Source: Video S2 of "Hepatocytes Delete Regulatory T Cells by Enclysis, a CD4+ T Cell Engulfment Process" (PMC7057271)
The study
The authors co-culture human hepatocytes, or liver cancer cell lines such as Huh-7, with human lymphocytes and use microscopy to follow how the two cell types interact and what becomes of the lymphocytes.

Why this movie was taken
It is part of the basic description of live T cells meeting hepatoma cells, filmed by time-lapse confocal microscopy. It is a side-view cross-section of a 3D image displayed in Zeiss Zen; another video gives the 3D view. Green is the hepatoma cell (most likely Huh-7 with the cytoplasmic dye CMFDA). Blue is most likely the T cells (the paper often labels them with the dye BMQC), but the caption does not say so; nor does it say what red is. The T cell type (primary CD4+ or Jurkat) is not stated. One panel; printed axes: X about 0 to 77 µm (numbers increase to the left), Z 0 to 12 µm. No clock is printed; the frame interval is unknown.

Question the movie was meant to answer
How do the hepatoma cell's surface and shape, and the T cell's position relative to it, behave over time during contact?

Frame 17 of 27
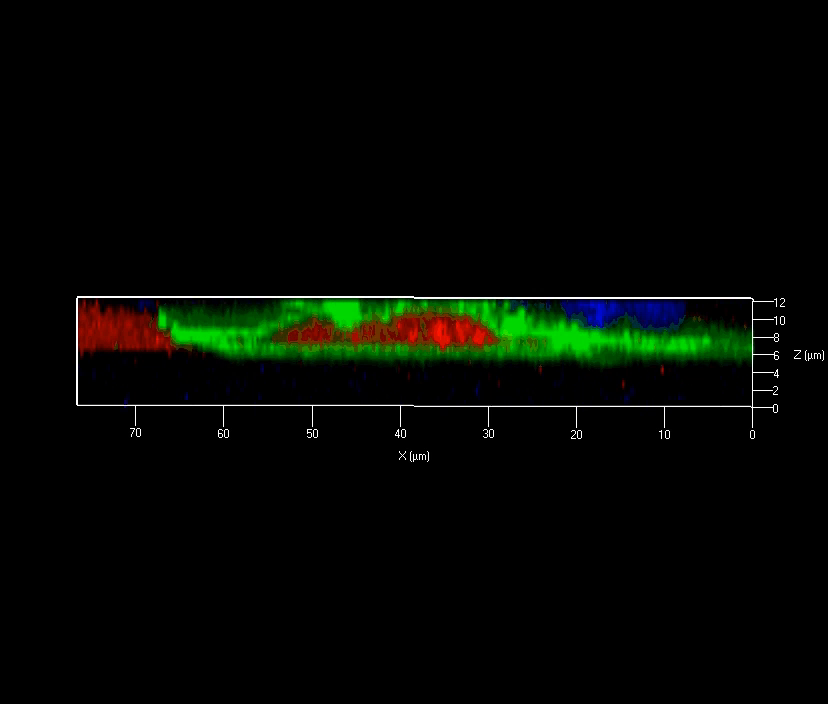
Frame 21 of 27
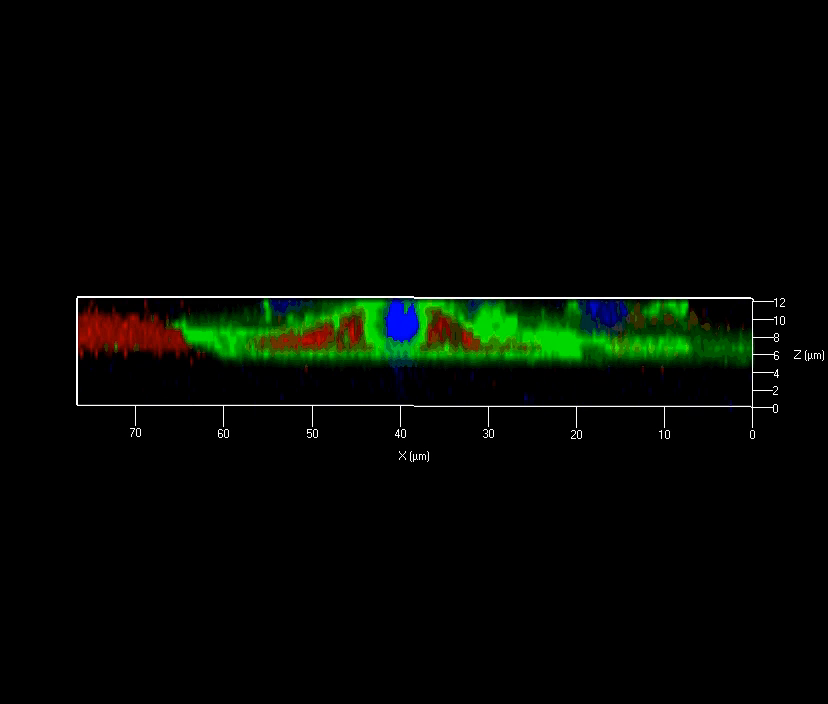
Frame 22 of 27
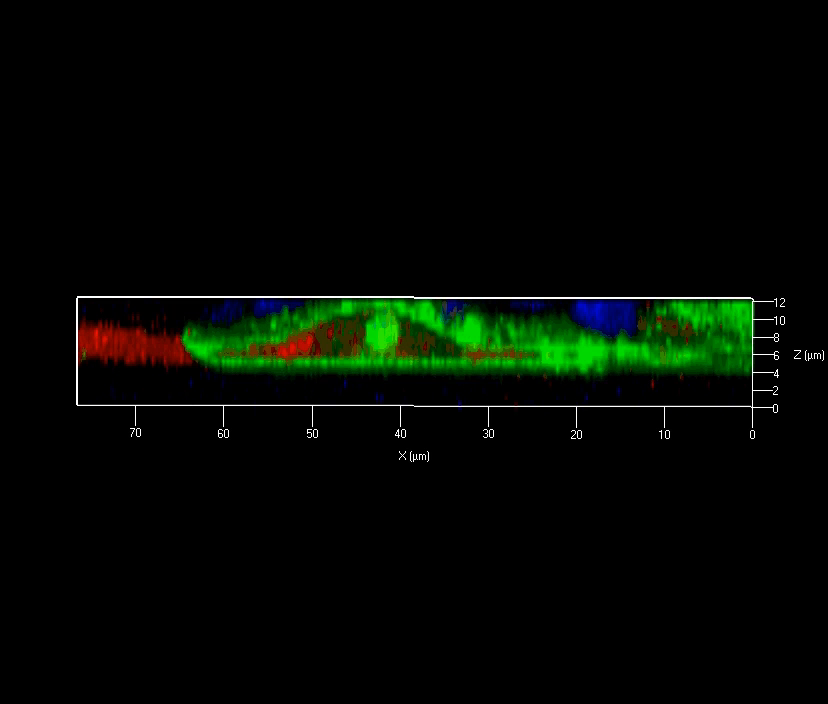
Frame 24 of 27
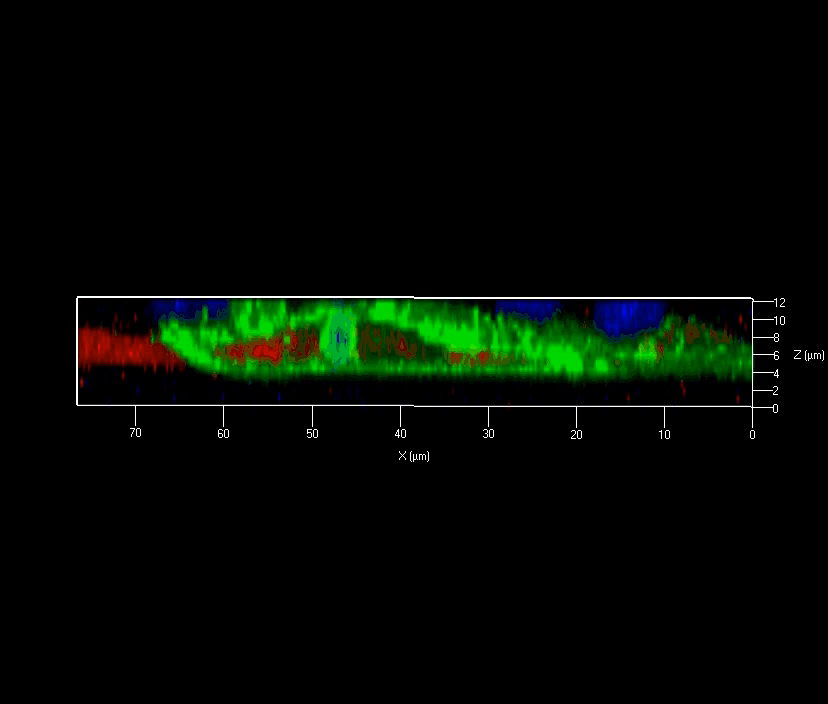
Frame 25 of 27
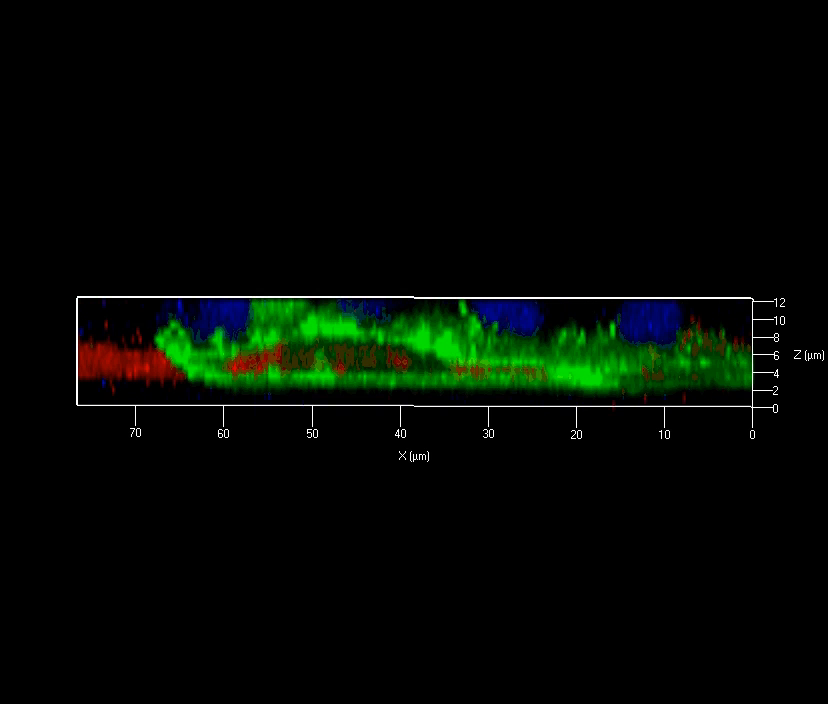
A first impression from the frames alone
After closure the enclosed T cell is carried toward the neighbour at a nearly steady pace, reversing its earlier movement. Seen: the T cell section lies near X 43.5 µm at frame 18 and about 40 at frames 19 to 21. The column then lies near 42, 44.5 and 47 at frames 22 to 24 and near 52 at frame 26. That is about 2.5 µm per step, always toward the neighbour. Before this, the T cell had moved the opposite way, from about 50 (frames 13 to 15) to 40. The hepatoma edge advances only a few µm over the same period and the far T cell moves the opposite way, so rigid drift cannot explain it. Inference: the start of steady motion coincides with the roof closing. This suggests a switch from a T cell crawling in an open pocket to a compartment moved by the host, by microtubule motors or cortical flow. A T cell still crawling inside its vacuole, or a section sliding along an oblique object, would also fit. Known: phagosomes and other large vacuoles are moved by motors in other cells.

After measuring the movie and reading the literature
Swallowed T cell shifts along with host contents
In the one engulfment that could be measured, a swallowed T cell turned back and moved about 7 µm toward a neighbouring cell in roughly half an hour, but a nearby patch of host contents moved almost as far, so the movie does not show that the host hauled the T cell as separate cargo.

The tests that would settle this, 3D tracking against a host nucleus marker and blocking of host motors, cannot be run on these files. What follows rests on one T cell in one host.

The T cell does turn back. In the section it sits near X 40 µm at frames 19 to 21, then near 42, 45 and 47 at frames 22 to 24, each time closer to the red neighbour. Video S4, another view of the same event that keeps the T cell's body in sight, shows the same turn and about 4.9 µm of return up to frame 23. Its time stamps are about 9.7 minutes apart, so the pace is near 0.25 µm per minute. The steady run is only three steps: no T cell is seen in frame 25, and the haze in frame 26 may be another cell or out-of-focus light.

The idea that the host hauls it as cargo is not supported. A red patch in the host, just ahead of the T cell, moves 6.2 µm while the T cell moves 7.1, and the neighbour boundary stays put. The T cell therefore hardly moves relative to that part of its host. Before enclosure it had already moved the same way, from 38 to 47 to 51 µm, faster per step (order by eye). Dynein-carried phagosomes of 3 µm move about nine times faster, though in other cells.

Several measurements go against a simple ride with the host. The host's right side moves the other way or not at all, the green window shows no shift from frame 21 to 22, and both windows shift little after frame 24. In S4 the T cell comes 2.9 µm nearer the host's front, and the red beside it moves only in the second step. So only part of the interior moves with it, and the T cell might be pushing the patch.

The timing claim is open. The stack top cuts off the T cell until frame 21, and the sample sinks about 1.1 µm in the next step. Yet Video S3 shows the dome closing at about frames 20 to 21 by eye, so the turn may truly follow closure.

The one independent time-lapse, Video S6, shows an enclosed T cell shifting with no steady direction, by eye: 0 of 1 repeats. The source paper reports capture and retention, with no tracking in the text, Figure 1 or Figure S1. Movement of swallowed live cells is what emperipolesis means. What is left as new is a measured co-shift in one event; its cause is untested.

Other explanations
(a) T cell crawling in its vacuole and pushing host contents, about 20%. For: it was motile before enclosure, and the patch lies just ahead of it. Against: spacing nearly constant over frames 21-24. (b) Section grazing a body that moves in Y or is re-shaped, about 15%. For: the section loses the cell at 16-17, narrows to 2-3 µm at 22-24 and loses it at 25. Against as sole cause: S4 keeps a wide body in view and agrees to frame 23; beyond that nothing excludes it. (c) Motor-driven vacuole transport, about 10%. For: the turn follows closely on closure, and large phagosomes are carried by dynein. Against: 3 µm phagosomes move at 2.3 µm/min, about nine times faster, though in macrophages and a smaller cargo; the host patch moves too. (d) Stage drift in X: excluded for frames 21-24 by the neighbour boundary.

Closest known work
Nearest opened: PMC7247839 (passages), a liver cell-in-cell review that defines emperipolesis as movement of live cells after internalisation; same general phenomenon; left as new here is only the measured co-shift of one T cell with a host patch. PMC7057271 (opened): the source; engulfment and retention, no tracking in what was read. PMC5719076 (passages): dynein transport of 3 µm phagosomes to the nucleus at 2.3 µm/min; differs in cell, size and speed. PMC5624876 (passages): entosis time-lapse; host nucleus pushed to the periphery, microtubules needed for invasion; no transport of the enclosed cell in the passages read. PMC8089374 (enclysis review): found, not opened, calls ran out.

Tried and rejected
Automatic blue peak found no T cell in frames 22 and 25 though it worked in 18-21, 23, 24 and 26; frame 22 is the centre of the gap in the host mound. Automatic leading-edge detection was erratic (S2 frames 20, 21, 23; S4 frame 19) and was not used there. The S4 green blob edge jumps from 492 to 432 px between frames 21 and 22, which I take as a different structure passing threshold; not used. Rectified S1 gave the early toward-then-away path and a shift in Y of about 5-8 µm around frames 15-17, with an X offset of about 7 µm from parallax. Roof closure in S2 was rejected as a precise start time because the stack top cuts the T cell in frames 18-21; but in S3 the dome is open at about frame 20 and closed at about 21 by eye, which supports the first reader's timing.

